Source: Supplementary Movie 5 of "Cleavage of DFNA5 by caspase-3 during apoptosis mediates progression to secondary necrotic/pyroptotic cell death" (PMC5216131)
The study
The authors work on DFNA5, a protein related to gasdermin D, and test whether it has a part in how cells die after apoptotic triggers. They use biochemistry, transfected 293T cells, and macrophages derived from the bone marrow of normal mice and of mice lacking the DFNA5 gene.

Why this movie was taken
It compares live macrophages of the two genotypes given the same drug, etoposide (150 µM), an inducer of apoptosis. Upper panel: DFNA5+/+ (normal) macrophages. Lower panel: DFNA5-/- (knockout) macrophages. It is the second of two representative fields. The images are greyscale views of the cells from a confocal microscope; no fluorescent marker is described or visible. Recording began 90 min after etoposide was added and continued for 150 min, one image every 2 min (76 frames, so about 90 to 240 min after treatment). No clock or scale bar is visible in the frames supplied, and the scale is not stated.

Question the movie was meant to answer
How do the shape and surface of the macrophages change over time after etoposide, and does this differ between cells with and without DFNA5?

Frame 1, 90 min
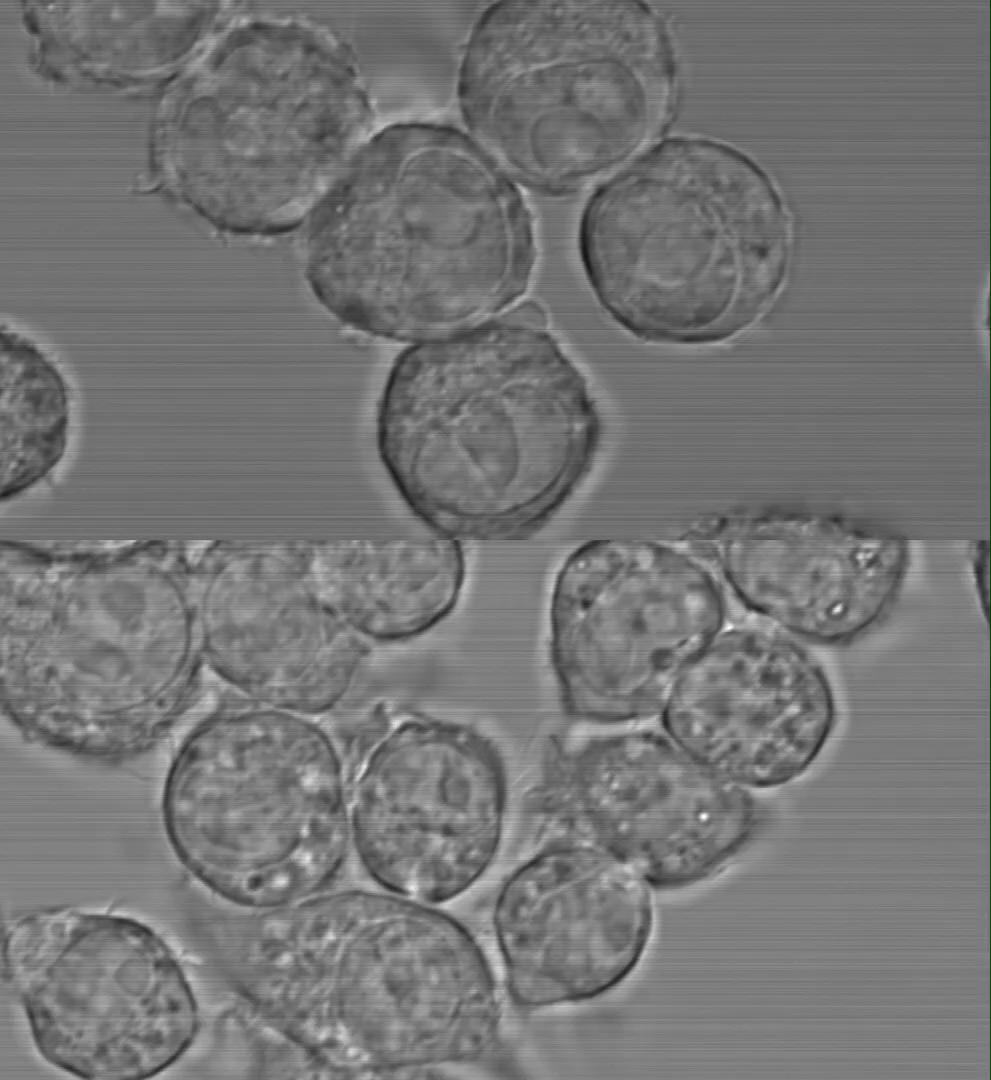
These are macrophages grown from mouse bone marrow, phagocytes that normally hold their shape with a cortical actin network pressed against an intact plasma membrane. Etoposide traps topoisomerase II on DNA, and the resulting breaks can trigger the mitochondrial pathway that activates caspase-3. That protease dismantles the cell: it promotes actomyosin contraction and blebbing, nuclear condensation and break-up into apoptotic bodies. The related gasdermin D, once cleaved by inflammatory caspases, forms membrane pores. The experiment asks whether DFNA5 similarly changes how a cell ends after an apoptotic trigger, perhaps by opening the membrane so that it swells and lyses.

At 90 minutes, neither genotype shows overt execution of death. The normal cells (upper panel) are mostly rounded, with continuous, sharp borders, large nuclei with smooth envelopes and visible nucleoli; one small, clear protrusion at a contact between two cells could be an early bleb or an ordinary membrane fold. The knockout cells (lower panel) also keep their borders, and several nuclei are discernible. Some remain elongated with ragged, ruffle-like edges, and many contain granules or vacuoles, probably endolysosomal. These differences in shape and granularity precede any visible death, so they cannot yet be attributed to DFNA5. Caspase activity is not reported here.

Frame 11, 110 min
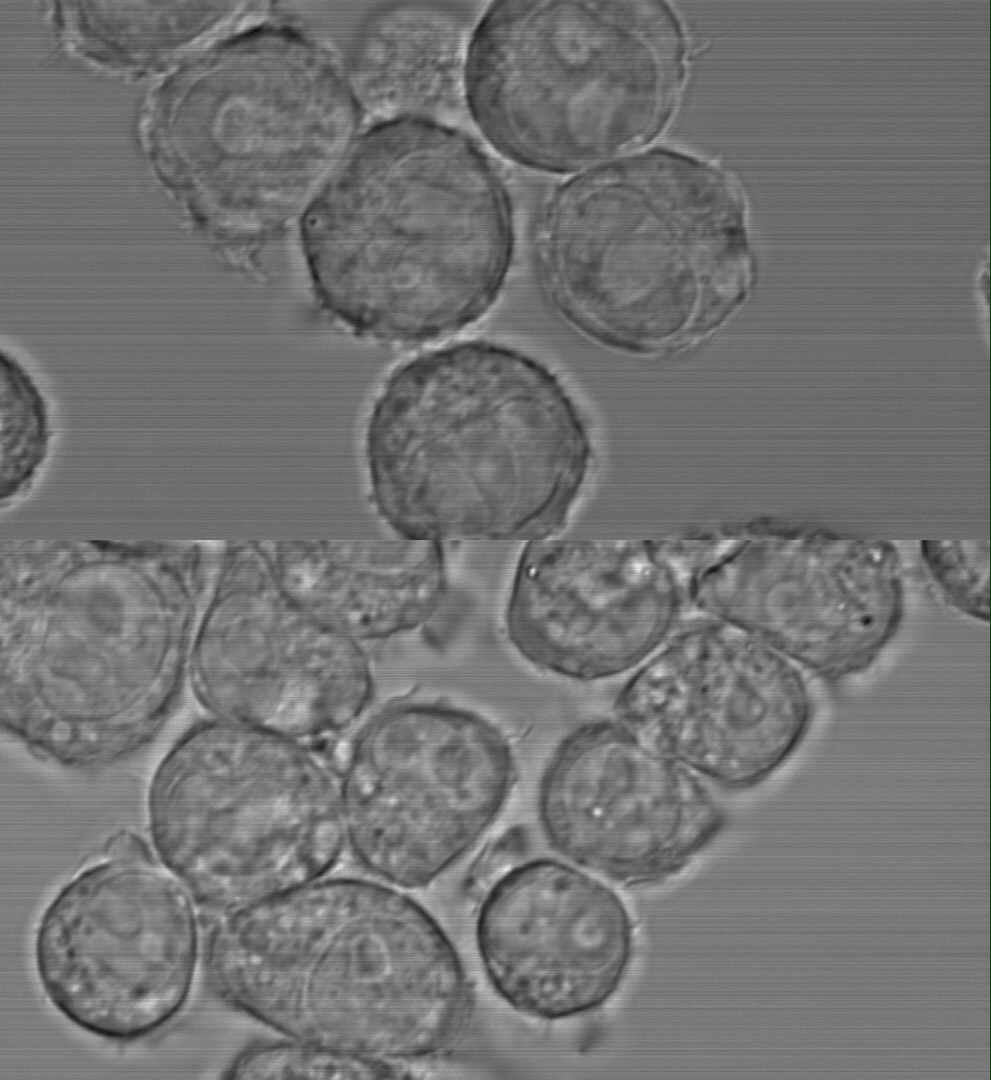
Macrophages of both genotypes are still in the lag before execution, with the actin cortex working and the plasma membrane holding. In the knockout group, thin curved folds and ragged lamellae rise from cell edges and disappear between images. A normal cell also throws out a ruffled protrusion at 94 minutes and has largely withdrawn it by 100. Such ruffling generally needs ATP and Rac-driven, Arp2/3-branched actin, so these cells are probably still energized. The clear protrusion seen on a normal cell at 90 minutes is gone by 94 with no sustained blebbing after it, which favours a passing membrane fold over the onset of apoptosis.

Cells shift against their neighbours, and some knockout cells become more compact, but none shows progressive shrinkage, fragmentation or ballooning. Nuclear outlines and nucleoli remain visible in many cells. DNA damage signalling is probably building upstream, without enough caspase-3 activity to dismantle the cell. DFNA5 therefore makes no evident difference yet.

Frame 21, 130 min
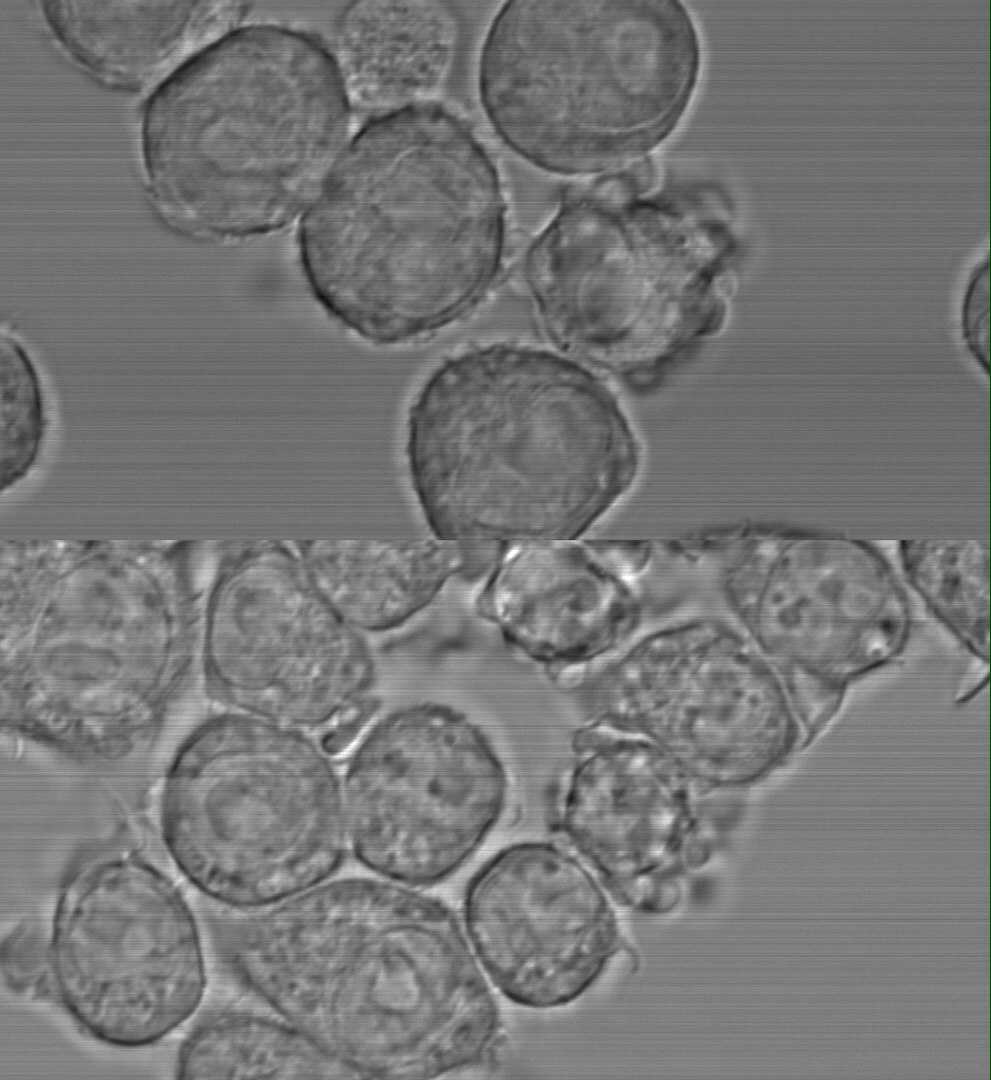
Three macrophages have now entered apoptotic execution, one normal and two knockout, so this phase does not need DFNA5. The normal cell begins pushing out small lobes by 116 minutes; by 130, clustered blebs stud one side and its once-clear nuclear outline is hard to trace. The two knockout cells show ragged, budding margins by 126 minutes, and by 130 they are smaller and coarsely mottled, one with rounded vesicles beside it.

Caspase-3 is probably cleaving ROCK1, which drives myosin to squeeze the cortex until membrane detaches and bulges. Shrinkage would fit ion and water loss through a still-sealed membrane, and the mottling may include chromatin condensation, though nothing here labels DNA. Neighbours keep smooth borders and visible nuclei, suggesting that each cell crosses its mitochondrial threshold independently, then changes within minutes.

No cell of either genotype has ballooned. If DFNA5 opens the membrane, that step should come later, and the blebbing normal cell is the one to follow.

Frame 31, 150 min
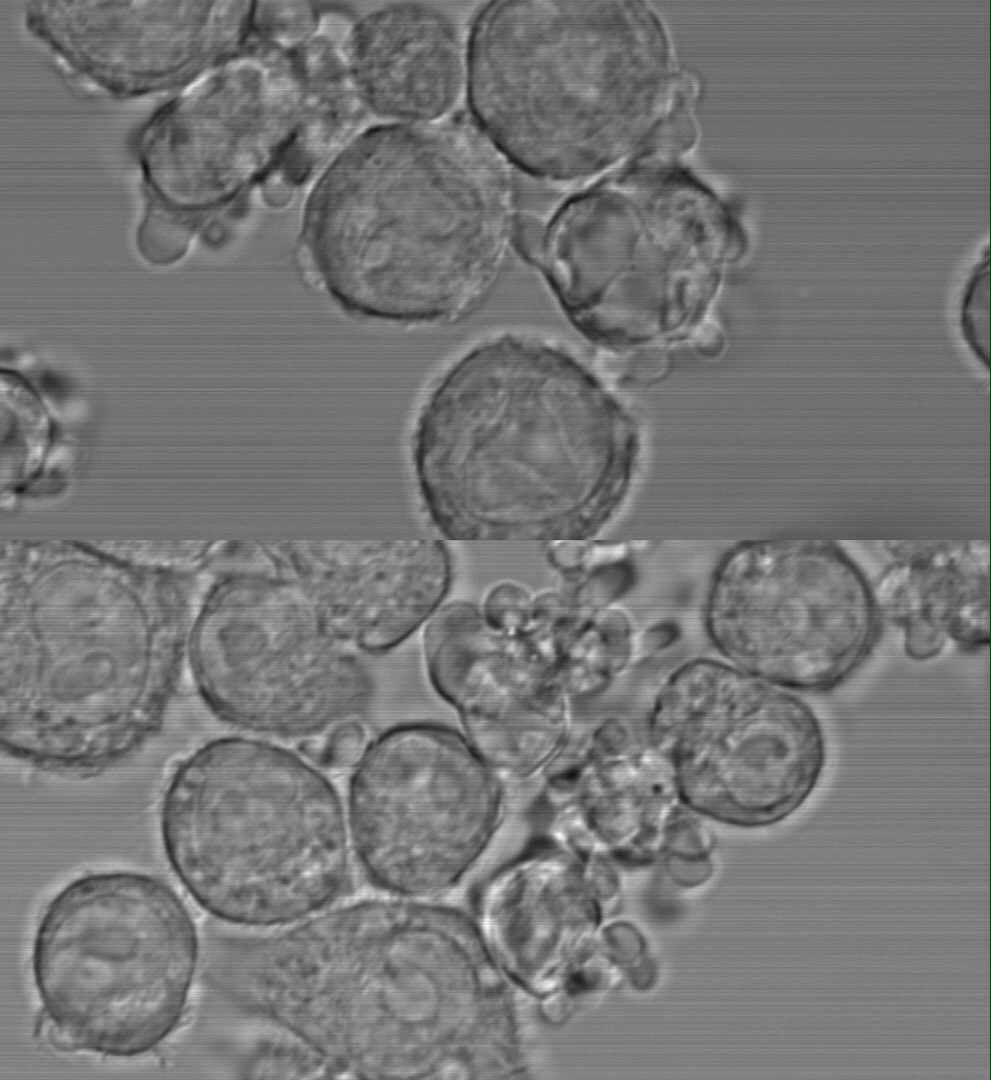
Apoptotic execution is spreading through both populations, one cell at a time. Two more normal macrophages join, one blebbing by 140 minutes and another by 146. Two more knockout cells follow, one from about 140 and one by 150. The initiated cells change rapidly within minutes while their neighbours keep smooth cortices and visible nuclei, consistent with a switch-like caspase step in each cell.

The knockout cells are being pulled apart. One throws its contents into broad lobes at 134 minutes, re-forms a compact body beside a vesicle cluster by 136, and is a small knot of fragments by 150. Such shifting lobes suggest that actomyosin still pressurizes a membrane that holds, as in apoptotic body formation.

The first normal cell is diverging: it carries fewer blebs, stays a single rounded body, and contains large clear compartments. This could be early fluid entry or vacuolation, but it has not ballooned, so lysis through DFNA5 remains unproven. The second normal cell still shrinks and blebs much like the knockouts.

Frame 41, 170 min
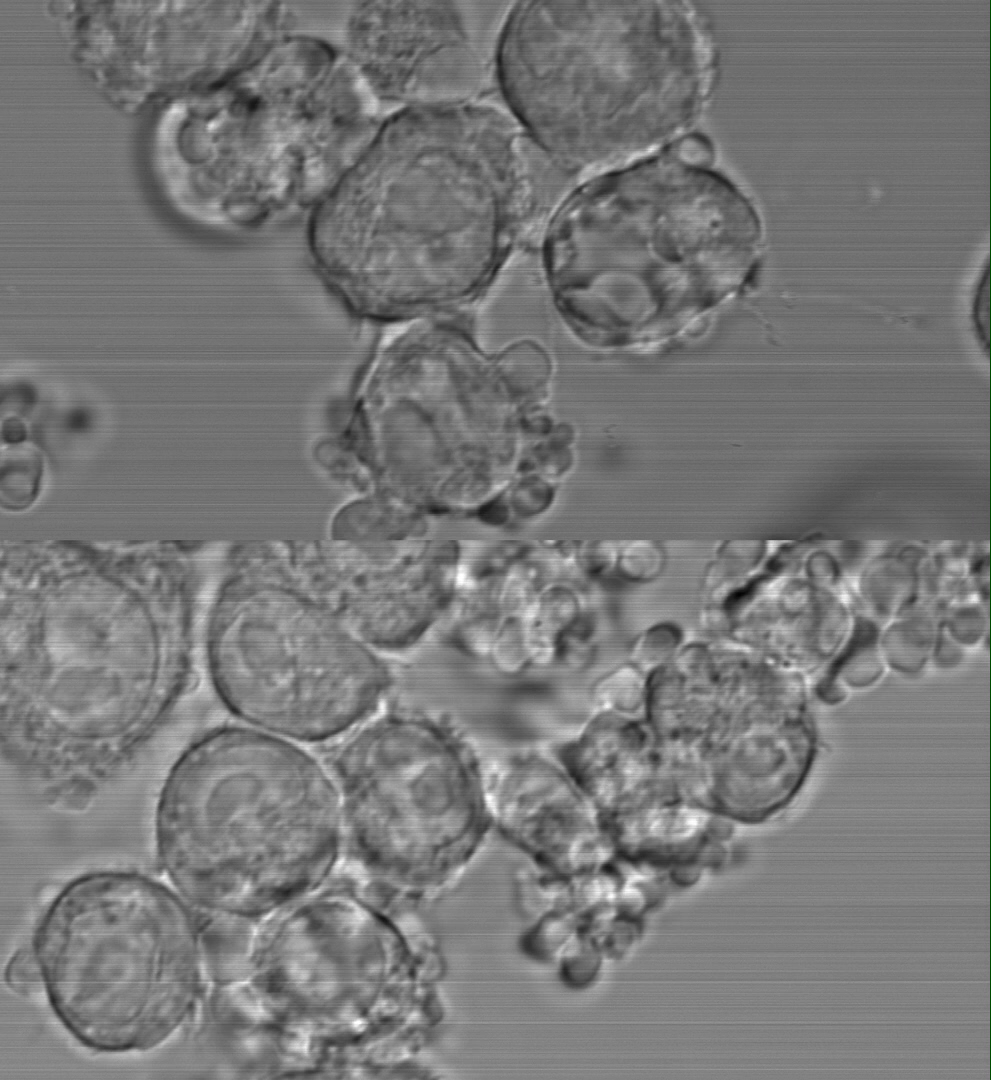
The genotypes still enter execution alike, and both now fragment. One more normal macrophage and two more knockouts lose their smooth cortex: all three are blebbing by 164 minutes, and by 170 the normal one is smaller, ringed by blebs and mottled inside. The elongated knockout cell also rounds up as it blebs, probably as contraction overcomes its hold on the substrate.

Knockout cells that started earlier continue to break into clusters of rounded vesicles with distinct borders. Those borders suggest mostly sealed apoptotic bodies, although permeability is not measured. The second normal cell does much the same, becoming a cluster of lobes by about 160 to 164 minutes before one broad, smooth lobe bulges from it at 168. A normal cell at the field's edge also leaves only vesicles in view, so fragmentation does not mark cells without DFNA5.

The first normal cell instead loses most of its blebs and re-expands around clear compartments, about a fifth wider than at 150 minutes. Falling cortical tension plus water entry would explain this, possibly through DFNA5 cleaved by caspase-3, but relaxation or flattening could too. It has only regained roughly its width before blebbing, so this is not yet ballooning.

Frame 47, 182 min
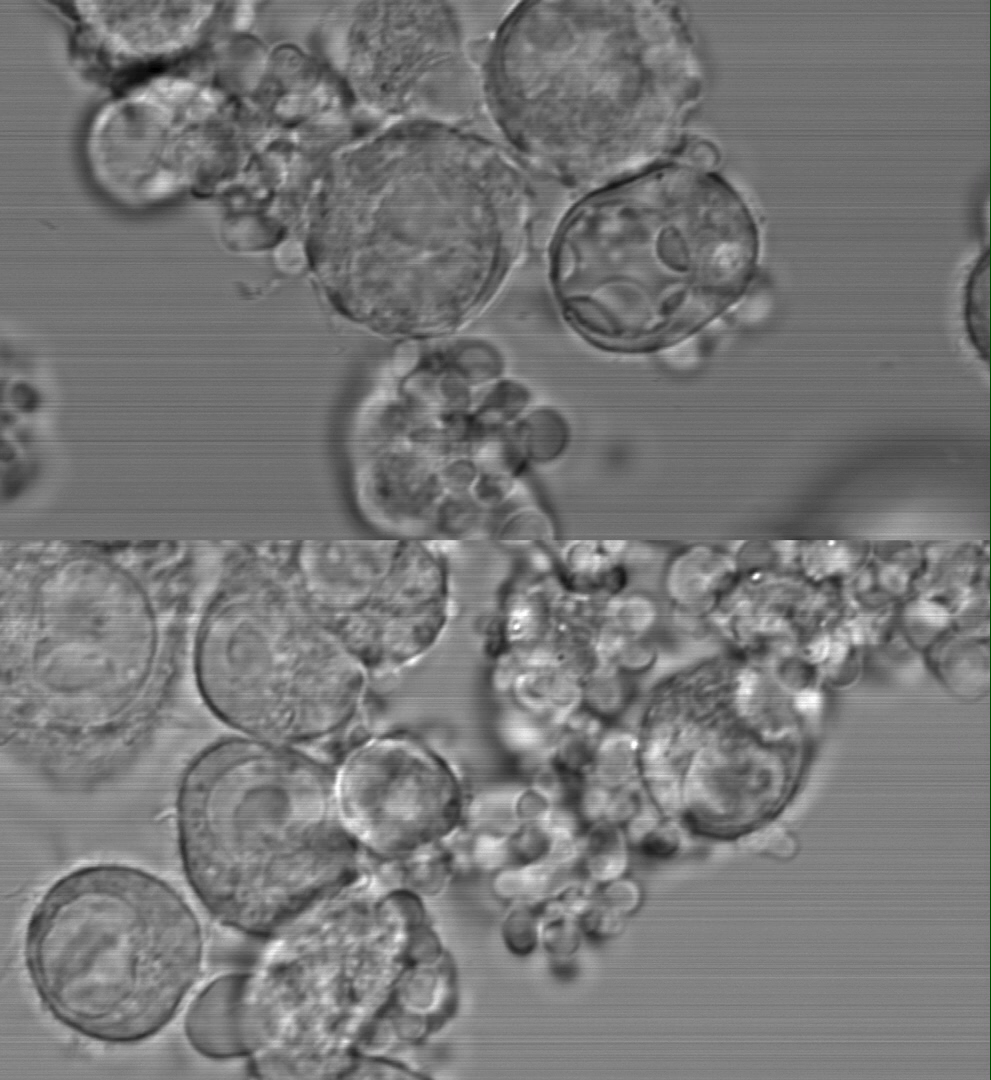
Execution keeps breaking normal macrophages apart, as it does knockouts. One blebbing normal cell draws into a compact body beside a trailing chain of vesicles. Another repeatedly changes shape between 172 and 178 minutes, then becomes a lobed cluster by 182. Those fast shifts imply that actomyosin is still squeezing a cortex whose membrane attachments are failing. A further normal cell, at the upper edge, begins to bleb at about 172 minutes.

The first normal cell does the opposite: it stays whole and rounded, with few blebs and sharply outlined clear compartments. Lost cortical tension or membrane leakage could explain this, but it has barely enlarged since 170 minutes, so DFNA5-dependent lysis remains unproven.

Knockout cells keep budding into rounded, apparently sealed bodies. One with a ragged edge shrinks, and its nuclear outline disappears between 178 and 180 minutes, probably as caspases dismantle the lamina and chromatin condenses. Another becomes coarsely mottled and extrudes a large smooth lobe. Other knockouts retain clear nuclei, so entry remains asynchronous.

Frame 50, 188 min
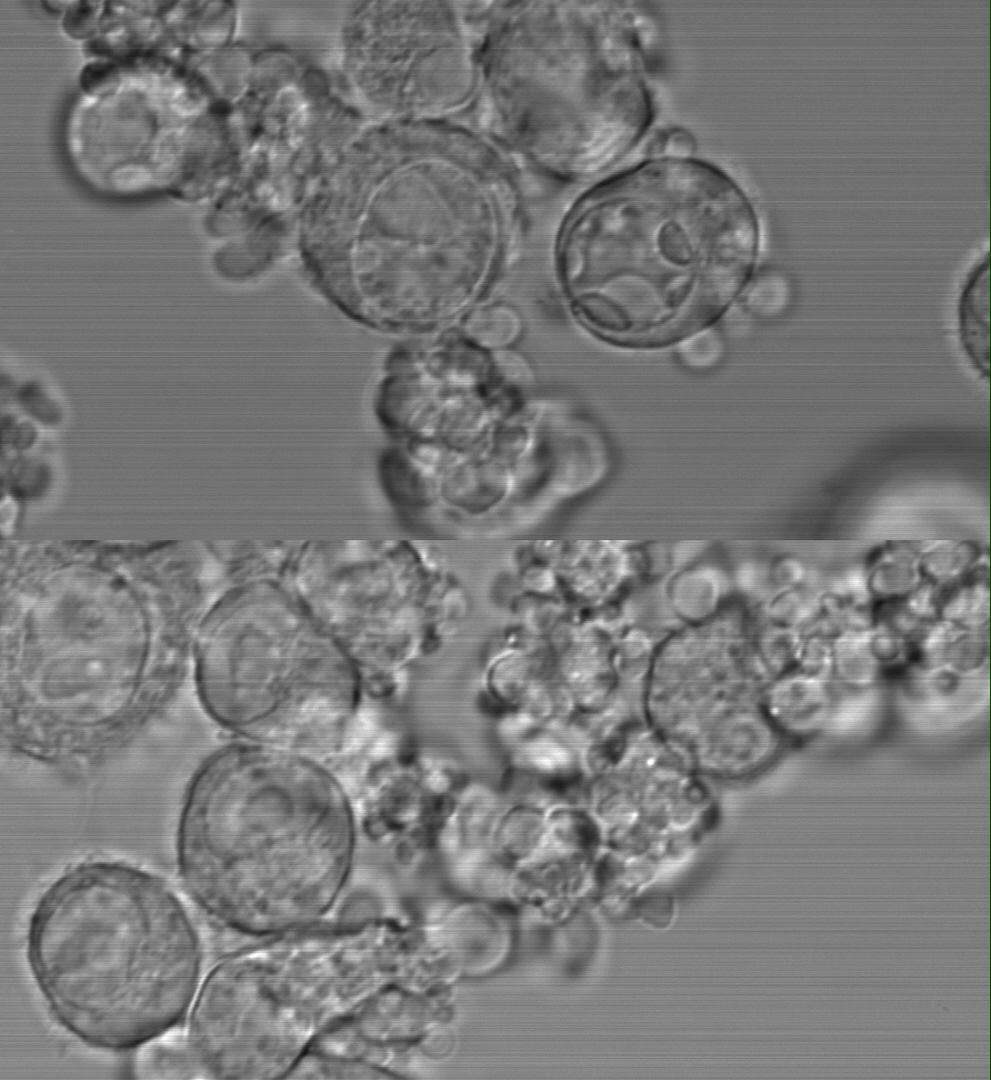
Knockout macrophages complete the contractile breakdown quickly, so caspase-driven dismantling clearly does not need DFNA5. One small rounded knockout cell has a smooth border at 182 minutes, turns angular and ragged by 184, buds by 186 and is a shrunken knot of fragments by 188. A neighbour's edge begins blebbing in the same interval, while three knockouts farther from the debris keep smooth borders and visible nuclei.

Normal cells enter the same programme: one contracts visibly and blebs along one side by 186, and the lobed cluster keeps rearranging its lobes, so its cortex is probably still contractile. The large central normal cell remains whole; its nuclear envelope becomes sharper, perhaps through a shift in focal plane.

The first normal cell rounds further, yet its clear compartments hold almost the same arrangement throughout. That stillness suggests cortical contraction has largely stopped, perhaps through ATP loss or membrane leakage. It has not swollen, however, so DFNA5-dependent lysis remains unproven.

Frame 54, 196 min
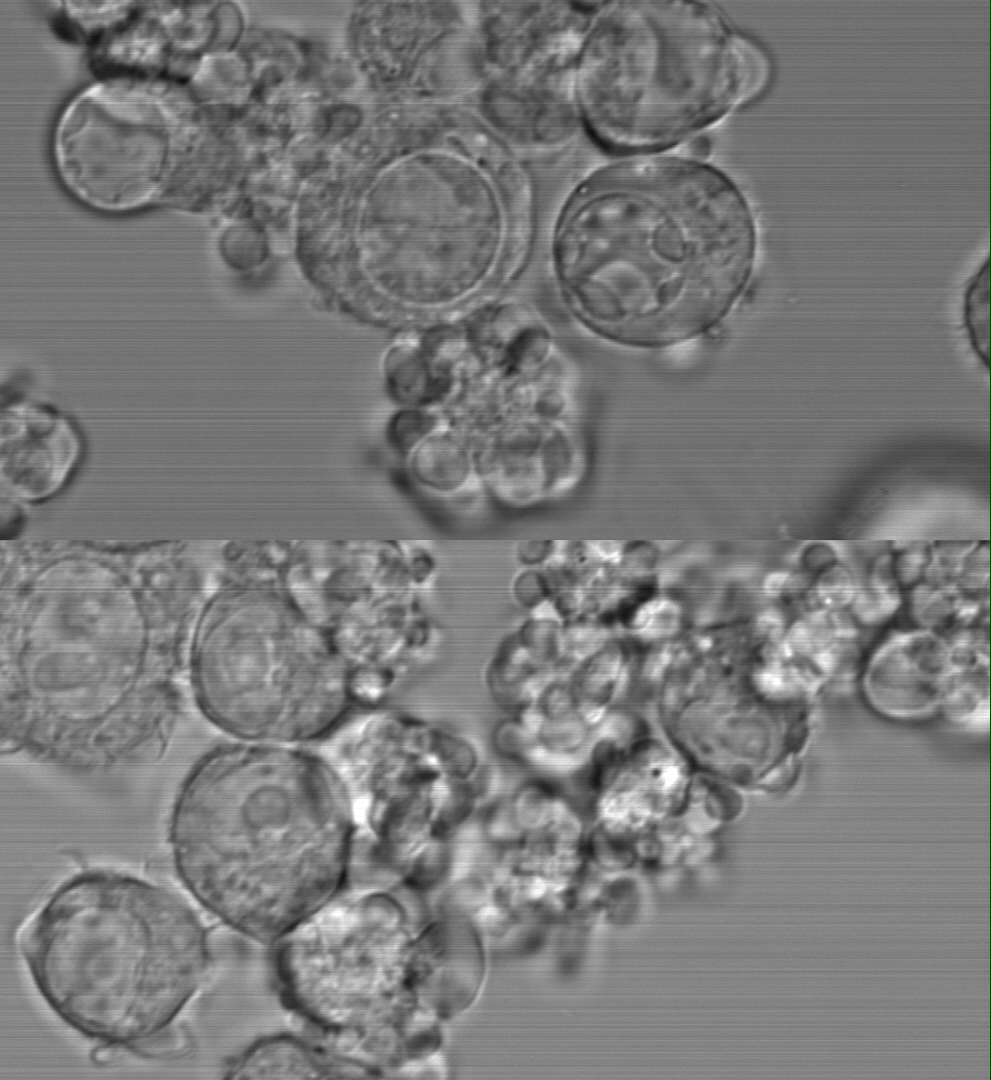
Contraction still drives the fastest changes in both genotypes. The elongated knockout cell at the lower edge, already blebbing since about 164 minutes, stretches out at 188, recoils by 190 into a mottled, blebbing mass, then puts out broad smooth lobes by 192 to 194 that re-form into a compact body with one large clear bleb. Such lobes suggest hydrostatic pressure behind a membrane that still holds. A neighbouring knockout instead grows thin, ruffle-like folds from 192 minutes while its nucleus stays visible, so it is probably still energized.

Among normal cells, the lobed cluster gathers into a rosette of vesicles around a granular core, and another cell shifts shape and pushes out a clear lobe by 196.

The central normal cell begins to change without fragmenting. Its border fades, a thin clear rim lifts along one side from about 192 minutes, and by 196 it is roughly a tenth wider than at 188, while its nucleus rounds up without growing. Early water entry beneath a loosening membrane would fit; flattening or focus could contribute. The first normal cell remains whole. Its clear compartments now lie within a single round envelope, probably its nucleus with condensed chromatin against the wall, though nothing labels DNA.

